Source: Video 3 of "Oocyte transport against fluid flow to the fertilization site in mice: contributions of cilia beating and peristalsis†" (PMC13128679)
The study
The author exposes the oviduct of living, anaesthetised, hormone-primed ICR mice in a chamber of circulating warm buffer (37°C), places a cumulus-oocyte complex (COC) on the fimbria, and tests what fluid flow, ciliary beating and muscle contractions (peristalsis) do in its transport.

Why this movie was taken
To see luminal fluid and a COC together in one oviduct; no inhibitor is described for this experiment. The COC was fixed with glutaraldehyde and stained with hematoxylin so that it shows as a dark spot through the oviduct wall. A small amount of India ink (<0.1 µL), a dark tracer of the fluid, was injected into the lower isthmus just after the COC reached the upper ampulla. Single colour view; printed labels mark the upper ampulla, India ink, lower isthmus and uterus. At least part is played at 4× speed (printed), and many frames are repeats. No clock or scale bar is known.

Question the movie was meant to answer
How do the ink and the COC each move within the oviduct, and does either affect the other if they meet?

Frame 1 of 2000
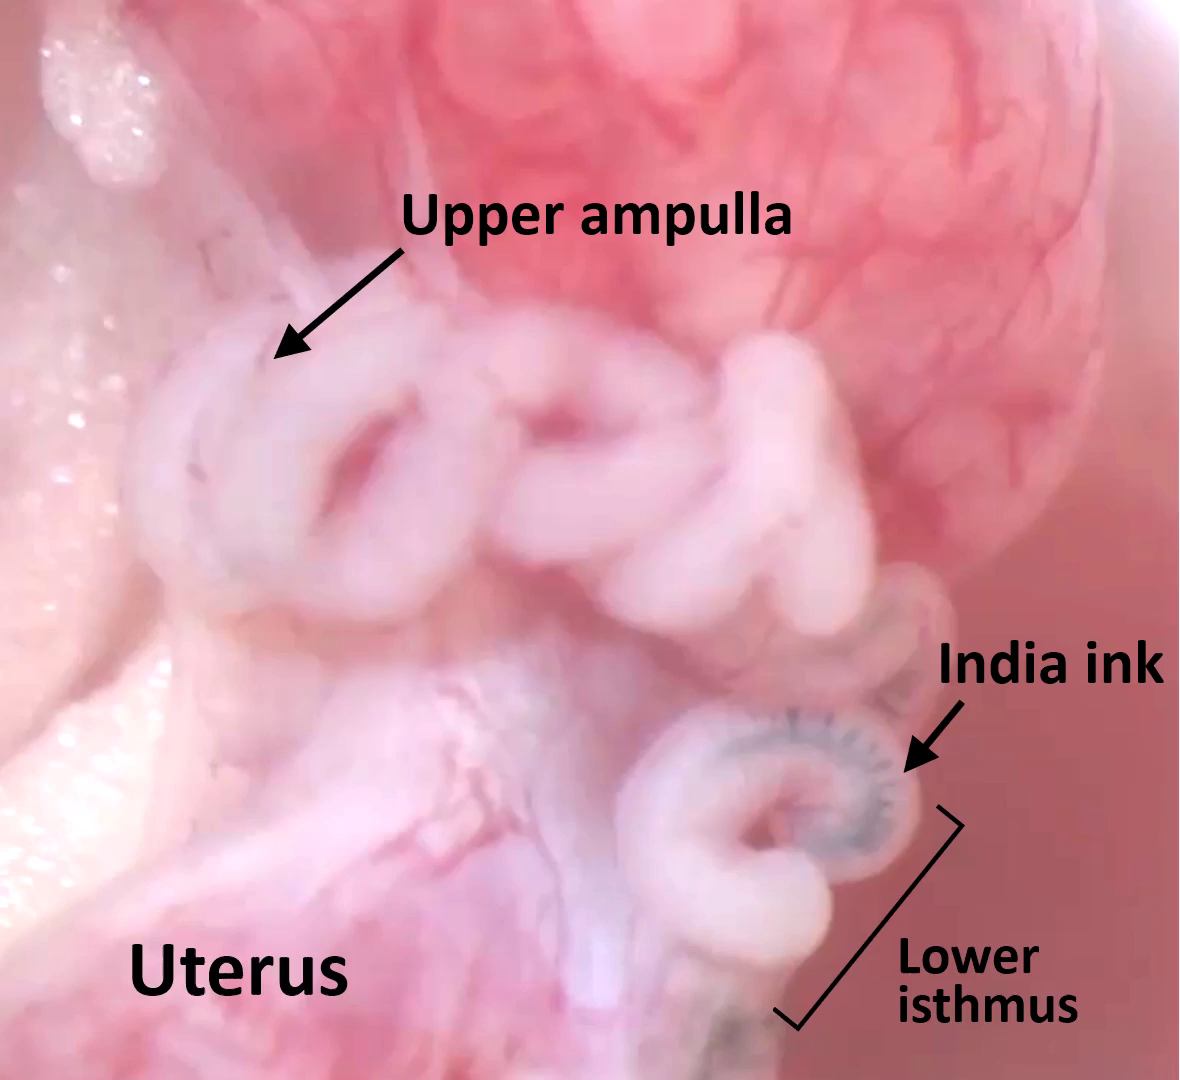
The mouse oviduct is a coiled tube that carries ovulated eggs from the ovary toward the uterus. The large, vascular organ beside the coils is probably the hormone-primed ovary, its rounded bulges likely follicles or corpora lutea. Eggs arrive in a sticky cumulus matrix. From other work, cilia, dense in the fimbria and ampulla, grip and sweep this matrix, while smooth muscle, thicker in the isthmus, squeezes the tube and shifts its contents. Secreted fluid can also move, and not necessarily in the egg's direction. Here the stained COC reports egg transport and India ink reports fluid, so the experiment can ask whether they travel together, pass or obstruct one another.

At this moment the two tracers are far apart. Ink fills part of a lower isthmus coil, where short, regular dark teeth along its outer curve suggest that fluid has entered the recesses between mucosal folds. Fainter grey in neighbouring segments may be ink that has already spread, from injection or contractions. The COC should be in the labelled upper ampulla, where small faint marks show through the wall, but I cannot identify it confidently. The intervening coils are pale, with no obvious ink. One frame cannot show flow direction, ciliary beating or peristalsis.

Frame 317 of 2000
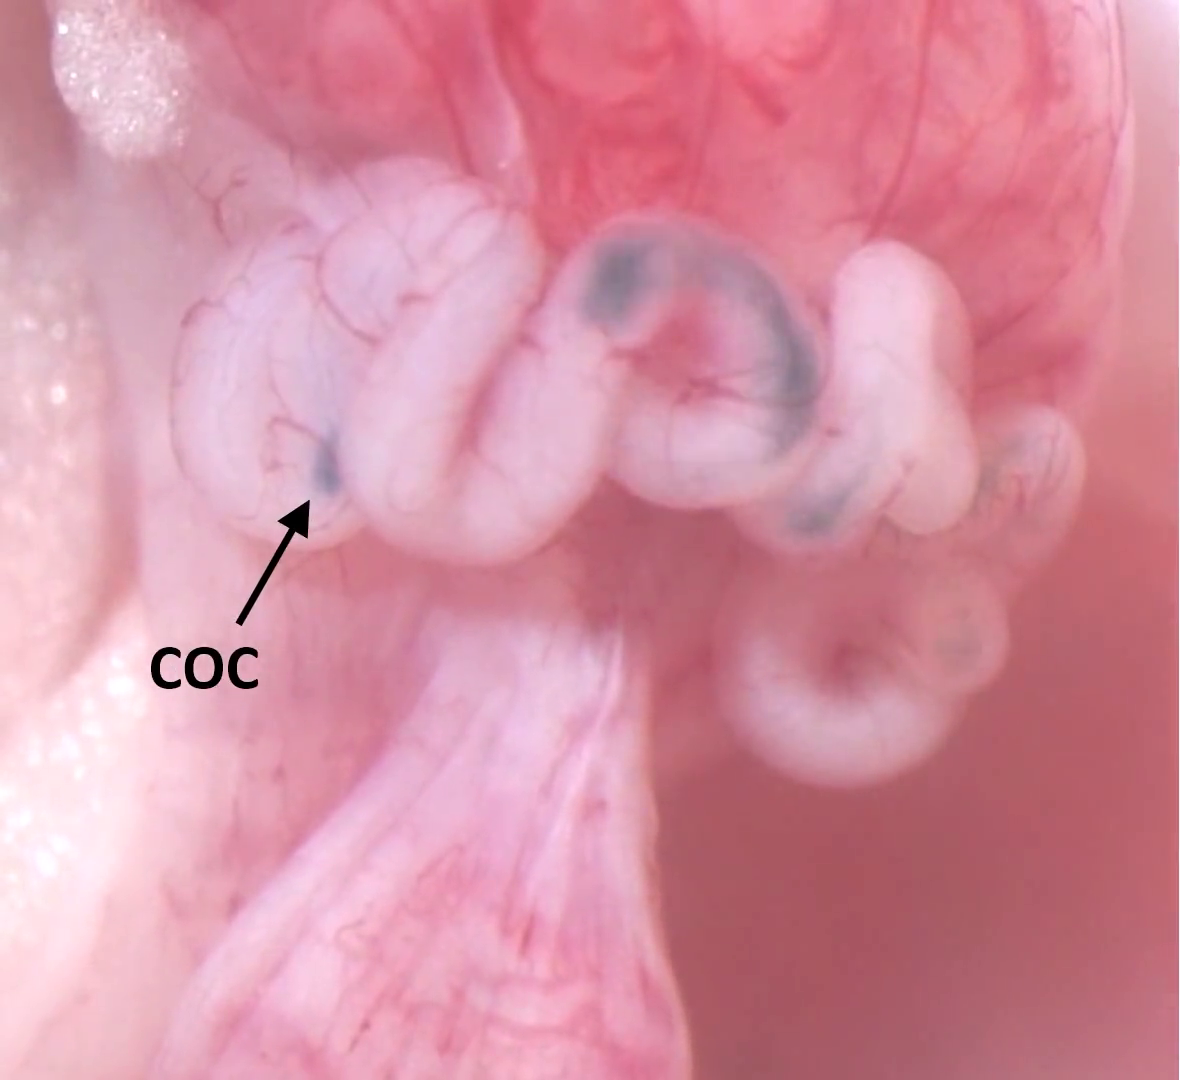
The oviduct is carrying fluid toward the ovary, the reverse of the egg's route: ink has advanced from the lower isthmus into the middle coils, while the COC, now clearly visible in the ampulla, holds its place. The labelled isthmic coil first empties into the next coil, then refills from its uterine end. After a tool briefly displaces the lowest isthmus, the ink passes through the upright coil as a bolus. It then travels along the central loop's lower limb, around its outer bend and into the upper limb, which widens as it fills while the lower limb empties. Ink in the coil behind also shifts between limbs, leaving a separate pool.

This filling ahead and clearing behind fits peristalsis, with circular muscle probably squeezing the lumen behind each bolus. Injection pressure and handling may have helped early on, but would less easily explain separate boluses once the tool is gone. Cilia, known to beat mainly toward the uterus, are an unlikely driver. The COC's hold probably reflects cumulus adhesion to ciliated folds, although no ink has visibly reached it, so its resistance to this flow is untested.

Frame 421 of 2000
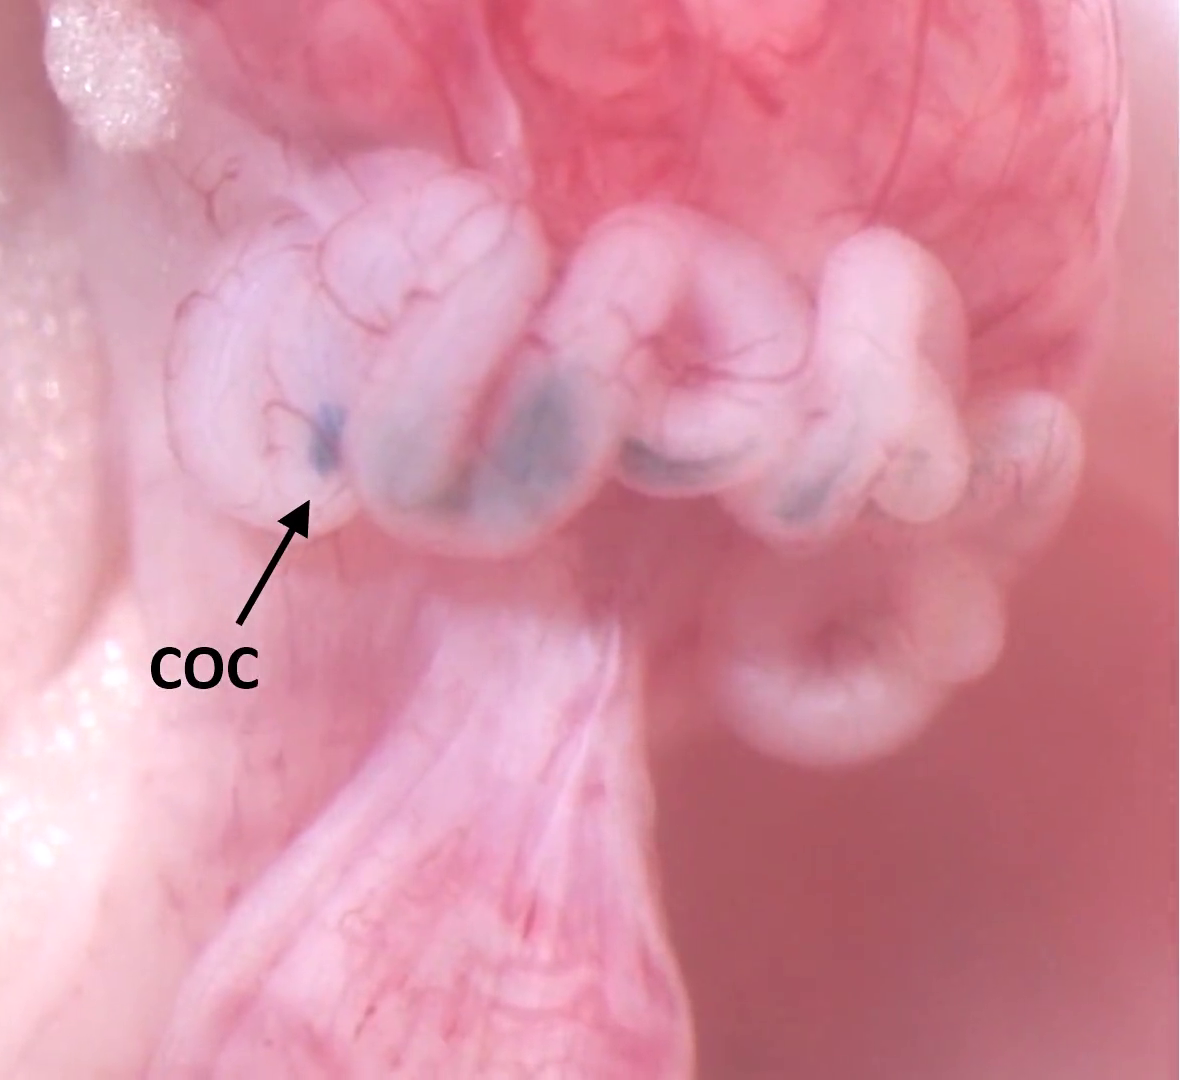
The isthmus is delivering fluid toward the ovary in successive portions. The main ink bolus has left the central loop and entered the wider, U-shaped bend beyond it, probably lower ampulla. There the ink looks broader and more dilute, as expected if it mixes with fluid among the mucosal folds of a roomier lumen. It stays in the bend while the loop's upper limb remains pale, so this fluid shows no obvious backflow.

Behind it, the upright coil toward the uterus starts with ink and then clears; ink next gathers in the adjoining coil and the central loop's lower limb, forming a crescent along the outer curve. This repeated forward transfer strengthens the case for peristalsis over a single injection push, although the squeezing ring itself is not resolved.

The COC keeps its place in the ampulla with little net movement. The inked bend lies beside it, but a pale stretch of lumen probably still separates them, so they have not visibly met.

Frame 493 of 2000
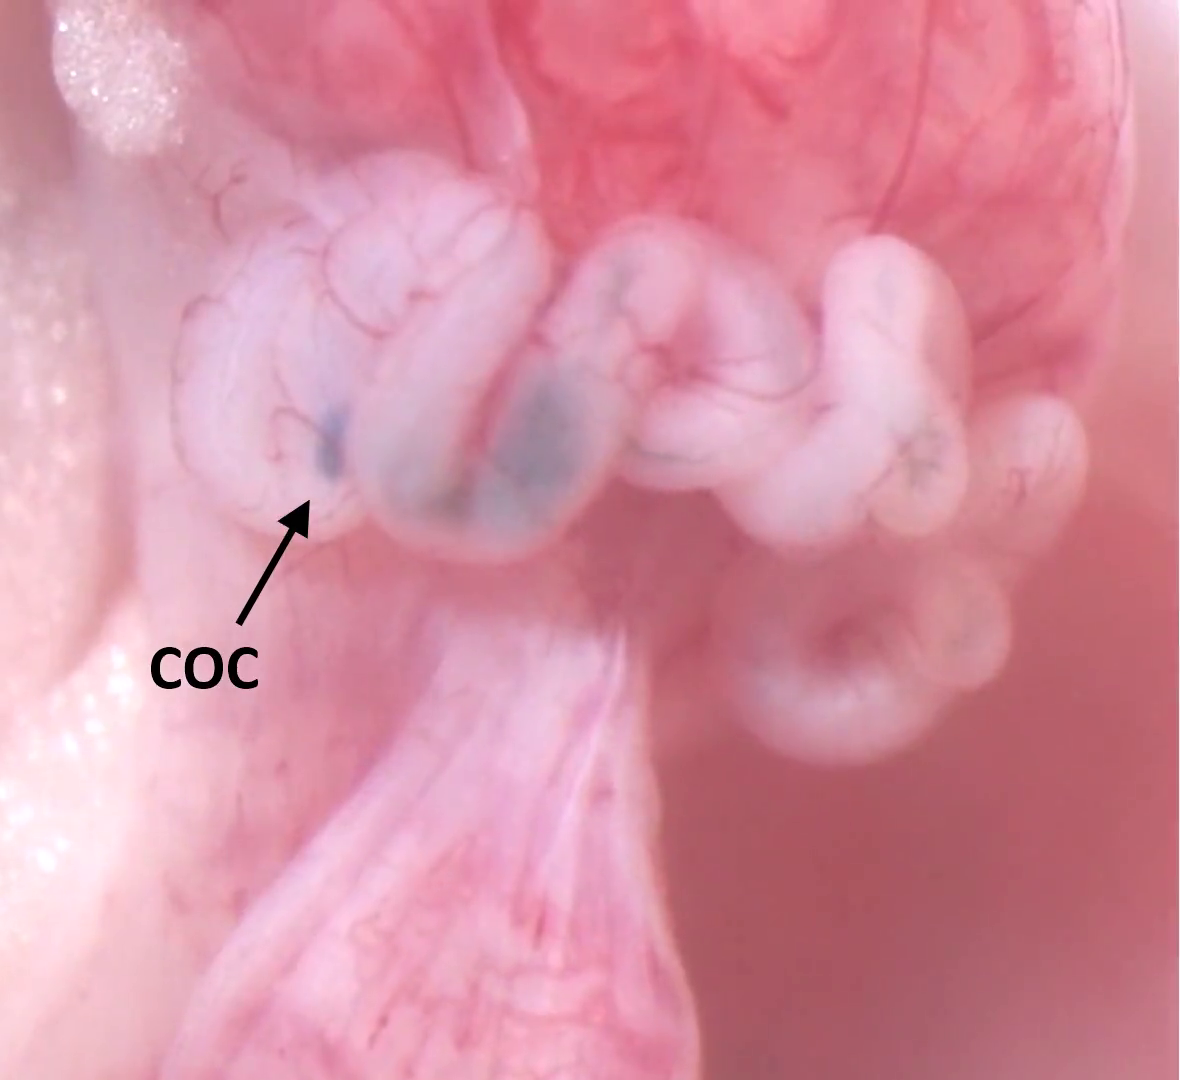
The isthmus keeps pushing fluid toward the ovary, but its coils now seem to shuttle it both ways. In the small rounded bend toward the uterus, ink builds up as the adjoining coil clears, and a faint spot appears briefly in a coil still nearer the uterus. That suggests some reflux, although the rightmost coil also pales and could have supplied the ink. So the isthmic motion is probably less one-way than I implied earlier.

The rounded bend's ink is star-shaped, as expected where fluid fills the clefts between mucosal folds; it then pales as the lumen empties. Late in the interval, the central loop's crescent thins while ink appears around its outer bend and in its upper limb, so a second, fainter portion follows the first ovaryward. Local contractions of circular muscle would explain this alternation better than steady secretion or ciliary flow.

The ampullary bend retains its pool. The COC stays beside it with no clear net movement, and ink has still not visibly reached it.

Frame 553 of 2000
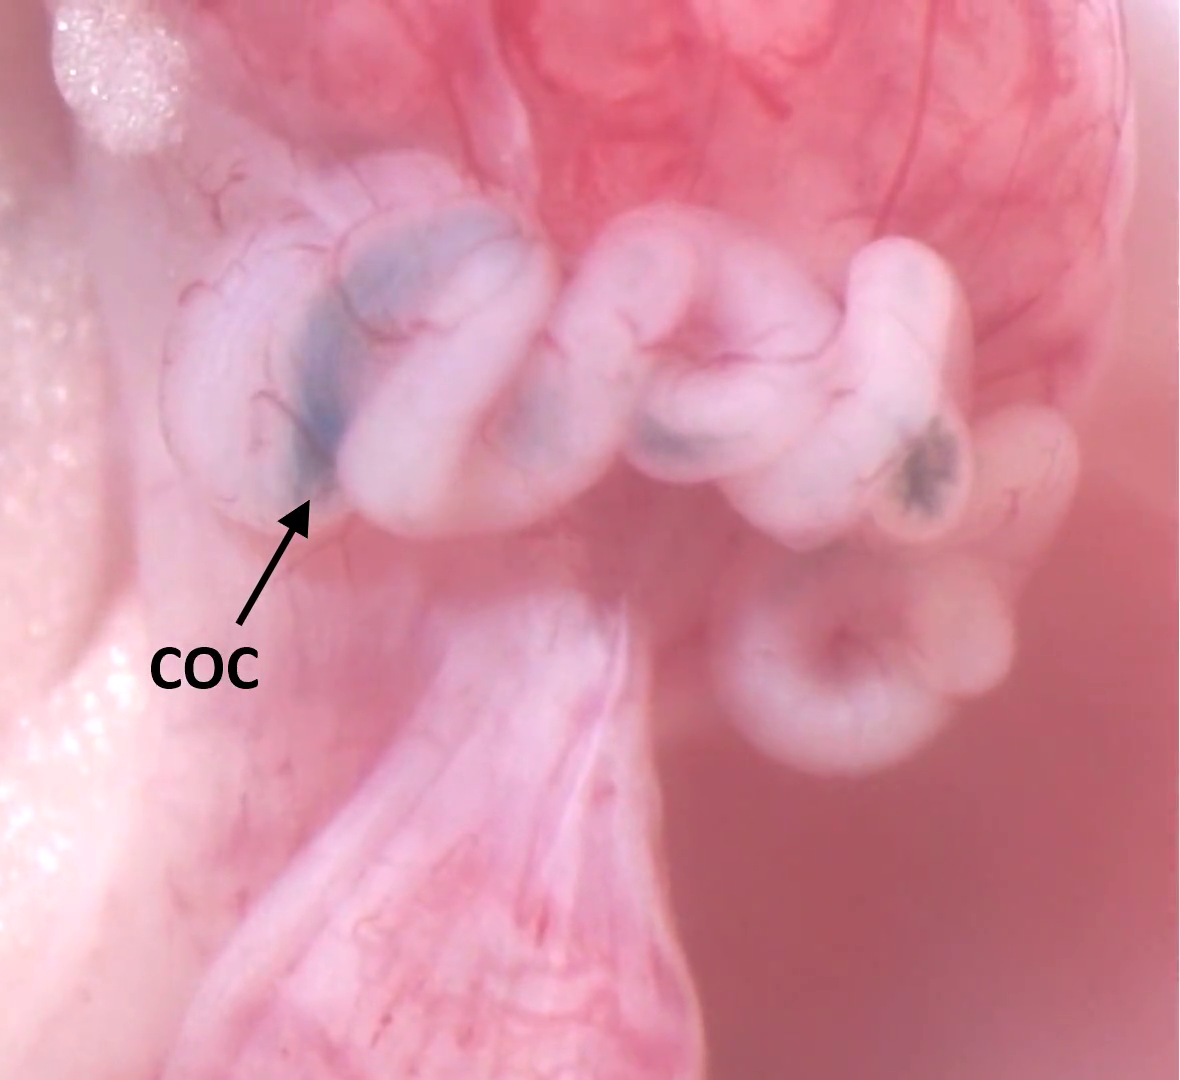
The oviduct has now driven the pooled fluid up to the COC, and the two tracers meet. The ampullary bend that had been holding ink empties: its contents move up the ovarian-side limb, round the next turn and down the coil containing the COC. The limb fills, then clears from the uterine end and ends pale and slimmer, as expected if a contraction travels ovaryward behind the bolus. Peristalsis therefore probably drives fluid in the ampulla as well as the isthmus, although cilia there are known to beat the other way.

By the end, ink surrounds the COC and greyish fluid lies just beyond it toward the ovary. The dense COC spot remains near its earlier place, so fluid seems to slip past rather than carry it off, probably because the cumulus adheres to ciliated folds. Ink now blurs its outline, so a small shift cannot be excluded.

Meanwhile the isthmic rounded bend refills strongly and the central loop's crescent returns, priming another portion.

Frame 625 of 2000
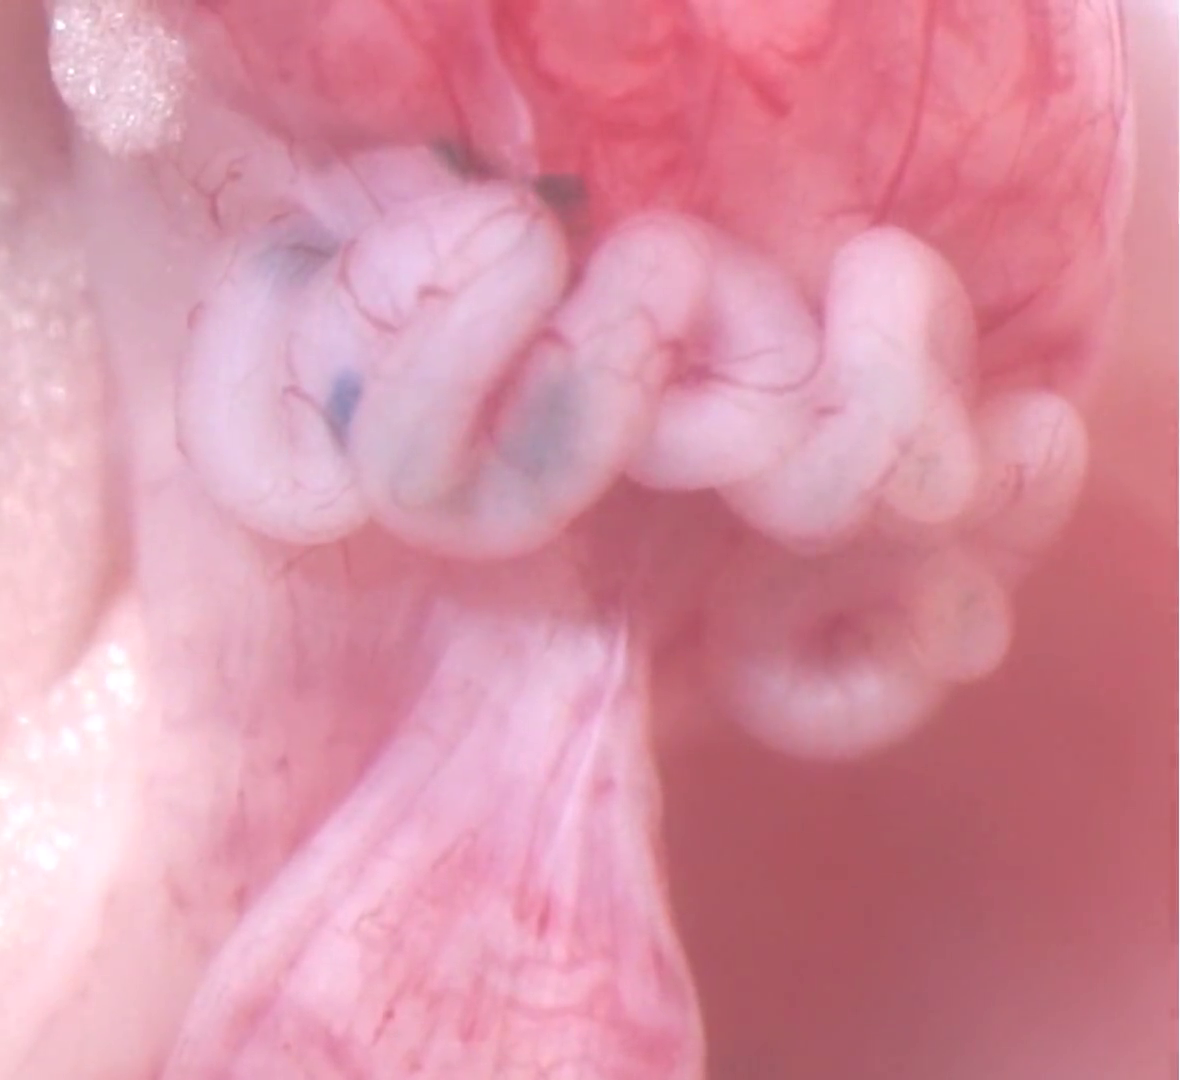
The oviduct has pushed fluid past the COC without carrying the COC along. The ink that surrounded it moves into the outermost ampullary coil, then drains up that coil toward the ovary. As it clears, small dark patches appear and grow between the coils and the ovary, probably ink entering or leaving the infundibulum, where less tissue hides it.

The COC re-emerges as a compact spot beside the same surface vessel, so the ink did not sweep it ovaryward. If anything it lies slightly nearer the turn toward the uterus, by less than half its own length relative to surface vessels, although the coils are deforming. Cumulus adhesion to ciliated folds would explain this hold, with fluid slipping through the remaining lumen.

Behind it, the isthmic rounded bend empties and the central loop's crescent travels around the loop, leaving it pale. The ampullary bend then swells and darkens as it receives this second main portion. This repeat of the fill-and-clear sequence again favours peristaltic pumping.

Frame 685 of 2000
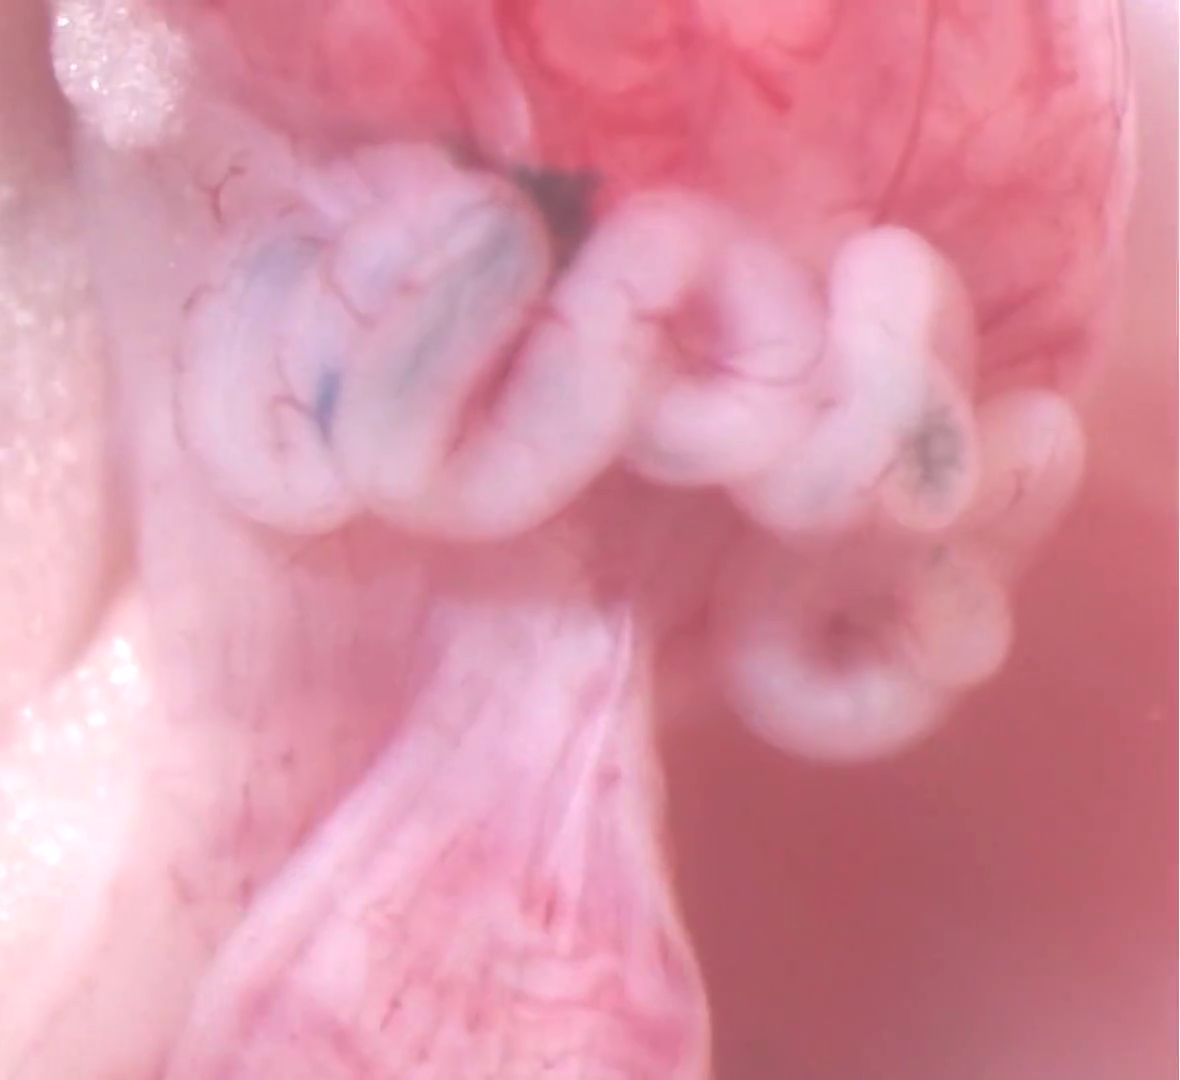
The ampulla is now pumping the second ink portion toward the COC, repeating the first cycle. The ampullary bend holds this pool for roughly the first third of the interval. Fluid then rounds the bend and fills the ovarian-side limb, while the segment behind pales and slims. By the end, the limb's uterine end is clearing too. Hold, then release with clearing from behind, fits an ovaryward wave of circular-muscle contraction better than steady flow. Lengthwise dark streaks in the filled limb suggest ink running between longitudinal mucosal folds.

The COC stays beside its surface vessel. It looks narrower, probably because the swollen limb partly covers it; this portion has not clearly reached it.

The dark patch beside the ovary enlarges before the second portion could arrive, so it probably comes from the first, perhaps leaving the infundibulum and collecting between oviduct and ovary. Meanwhile, the isthmic rounded bend refills in its star-shaped pattern and stays full, ready for a third portion.

